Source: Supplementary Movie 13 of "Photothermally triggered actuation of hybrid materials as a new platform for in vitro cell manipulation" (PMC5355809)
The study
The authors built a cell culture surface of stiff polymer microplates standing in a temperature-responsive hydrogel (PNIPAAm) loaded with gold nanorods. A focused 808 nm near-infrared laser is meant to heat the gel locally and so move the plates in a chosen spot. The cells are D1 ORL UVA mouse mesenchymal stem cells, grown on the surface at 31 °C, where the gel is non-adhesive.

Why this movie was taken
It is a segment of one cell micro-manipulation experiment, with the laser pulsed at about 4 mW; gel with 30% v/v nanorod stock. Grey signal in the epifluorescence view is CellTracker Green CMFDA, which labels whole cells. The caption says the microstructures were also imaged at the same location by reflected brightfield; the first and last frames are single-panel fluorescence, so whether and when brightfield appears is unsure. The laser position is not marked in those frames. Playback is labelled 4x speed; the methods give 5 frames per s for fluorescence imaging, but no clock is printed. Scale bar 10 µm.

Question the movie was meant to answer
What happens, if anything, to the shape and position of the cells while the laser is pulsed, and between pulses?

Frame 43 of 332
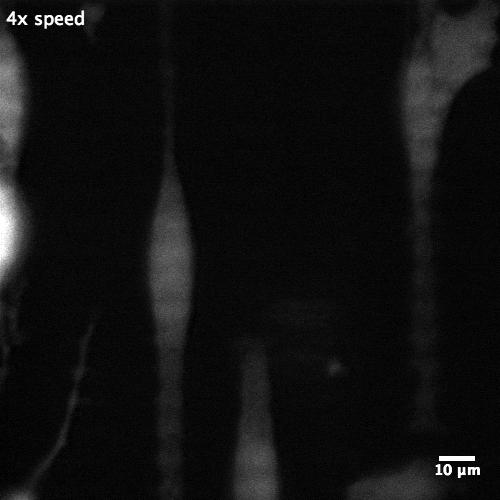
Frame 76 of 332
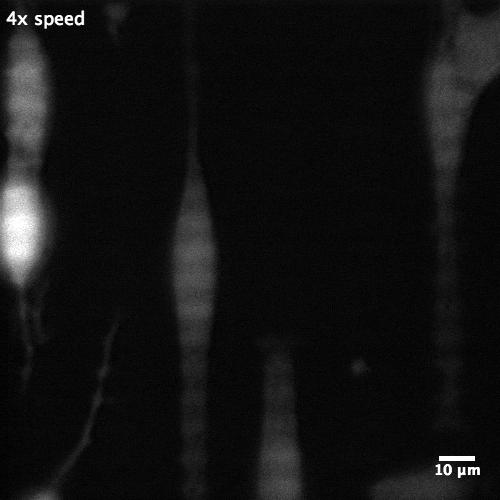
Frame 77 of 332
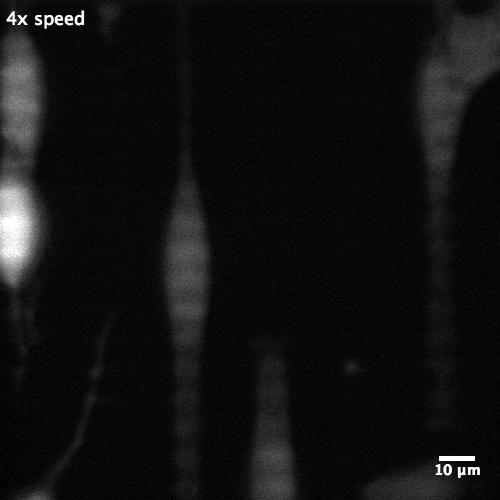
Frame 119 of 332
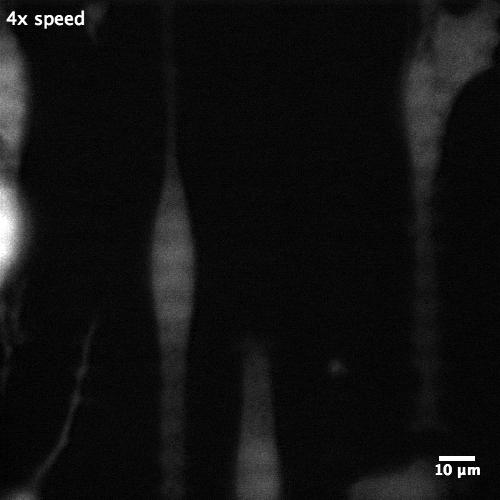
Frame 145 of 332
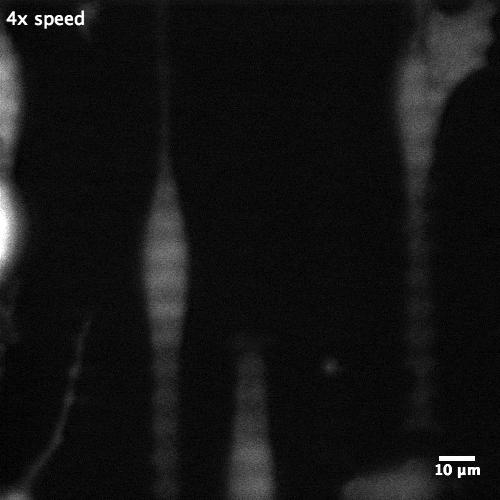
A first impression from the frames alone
Stage position may have switched the substrate between two loading modes: plates bunching along one cell's column, and plates tilting sideways between two cells. Seen: in brightfield the laser patch sits at almost the same optical position in both pulses. At 223-227 it lies midway between the central-cell and short-tail columns, and plates on both sides tilt inward. At 262-266 it lies nearly on the short-tail column, and plates bunch along that column. Inference: if this optical position also holds in CellTracker, the spot falls close to the short tail's tip in most fluorescence pulses (12-19, 43-53, 94-100, 111-116, 304-311, 330-332). Only at 165-174 does it lie near mid-gap. That would explain why the central cell bends most at 165-174 and why the short tail seems to reach further along its column in other pulses. It also revises my earlier notes, which put the heat in the gap for every pulse. One sample would then contain axial pull and lateral bend on the same cells.

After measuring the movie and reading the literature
Stage position shares laser pull between neighbouring cells
In one pair of neighbouring cells, sliding the sample a few micrometres under a fixed heating spot appears to change how much the second cell is pulled, but pull along the cell's length stays the main motion, so the two separate loading modes proposed are not supported.

What could not be tested comes first. No laser mark exists in fluorescence, only 1 of 7 fluorescence pulses is mid-gap, and 0 of 4 other movies opened offered a clean stage comparison. Everything below concerns one pair of cells.

Cells sit on columns of stiff plates, and a heated gel spot pulls plate tips inward. The first reader proposed that stage position switched the substrate between axial pulling and sideways tilting.

In brightfield, the first patch (x≈249) lies midway between columns at 208 and 292. In the second, columns lie at 178 and 260 and the patch centroid at 231-235. The stage moved, but the patterns are not alternatives. In the mid-gap pulse both columns moved axially by 7-9 px, with only about 1-2.5 px of plate rotation. In the other pulse the central column moved 2.5 px; the tail's 12 px may be aliased.

In fluorescence, a faint glow at x≈300 appears in 7 of 7 pulses. As heating spot it would refute the reader. Yet the central cell leans right in 7 of 7 and the tail leans left, away from the glow, in 6 of 7; the exception is 0.0 at 304-311. Dust near the next column moves at most about 1 px. A spot near x≈245 fits better, but is inferred; the cause of the glow is untested.

On that placement, 165-174 is the mid-gap pulse, as the reader guessed. Central lean rises to 2.0 px from 0.7-1.2, tail lean to 2.4 px from 0.6-1.6, and central axial pull at rows 430-450 to 4.2±1.8 px from 0.5-1.2. Tail axial pull is about 10 px, matching 3 of 4 usable pulses.

Against this: 330-332 gave only 6 px on the tail. At rows 380-400, central axial values reached -3.75 and -4.5 px in pulses that are not mid-gap, with positive values in others. The lean contrast is firmer than the axial one.

The source supplies the mechanism: a circular contracting region with a strong radial component and plates bending mainly one way (Supplementary Note 7), illustrated in Supplementary Figs 10-11. Fig. 7g-h and Supplementary Fig. 23c-d show this experiment only before and after. PMC10498418 maps radial strain against distance in a related gel. What remains new is the same-cell stage comparison.

Verdict: the geometry is real and the reader's spot placement is probably right. "Two loading modes" overstates a graded, known effect, so interest is low. The neighbour leaned in 7 of 7 fluorescence pulses, and the glow should not be trusted to locate the laser.

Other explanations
1. Two distinct modes, axial versus lateral (first reader's title). Against: axial motion of 7-9 px on both columns in the mid-gap brightfield pulse, and about 10 px tail axial pull at 165-174. For: lean is largest in the one mid-gap fluorescence pulse. 0.10.

2. The fluorescence spot is at the faint glow right of the tail (x≈296-303). For: the glow switches with the laser in 7 of 7 pulses and is nearly fixed in camera x. Against: the tail leans away from it in 6 of 7, and the central cell about 130 px away still moves. Dust about 35 px from it moves at most about 1 px, although its slight leftward motion fits either centre and its attachment to a plate is assumed. Cause of the glow (leak, reflection, scatter) is untested. 0.10.

3. Image shift between channels. Central cell x≈179 in fluorescence frame 282 and ≈178 in brightfield 258-278; unlikely, but a stage move at the switch could hide one. Included in the remaining 0.05.

4. Glow added to the tail edge. It would push the measured lean right; lean is left in 6 of 7. It may have helped to cancel the lean at 304-311 (not tested).

5. Drift, focus, bleaching. Light-off controls average about 0 and changes are time-locked; defocus still contributes to band loss and may affect the weaker axial matches.

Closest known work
Nearest: PMC5355809 (opened, source). Supplementary Note 7 and Supplementary Figs 10-11 give the radial pull, one-axis bending and skewed flanking plates. Left as new: only the comparison of stage positions on one pair of cells, in one movie.

PMC10498418 (opened by keyword): nanorod hydrogel contracts symmetrically toward the NIR spot, with strain plotted against distance. Same radial field; differs in a continuous gel without plates.

PMC12783973 (opened by keyword): photothermal microgels apply patterned compression or tension to stem cells. Similar aim; differs in 3D microgels.

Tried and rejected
- Reading the glow as the heating spot: judged unlikely on lean direction and small dust motion, not excluded.
- Glow centroid under the tail: contaminated by the cell, so only the part above the tip was used.
- Tail band matching: many windows had r 0.4-0.7 or hit the search limit; 12-19 and 304-311 gave mixed signs and were not used.
- Central-cell rows 380-400: signs differ between pulses (+3.5 to -4.5 px), reported as against the clean contrast.
- Movie 10 glow centroid and leans, Movie 14 upper-tail leans: contaminated or mixed in sign. Movie 14's lower cell leaned left at its top in 4 of 4 pulses, 0.3-1.7 px, the last within the spread of its own other rows; not proof.
- Regression on distance: not run. No tool calls remain, so no further test could be added at this check.

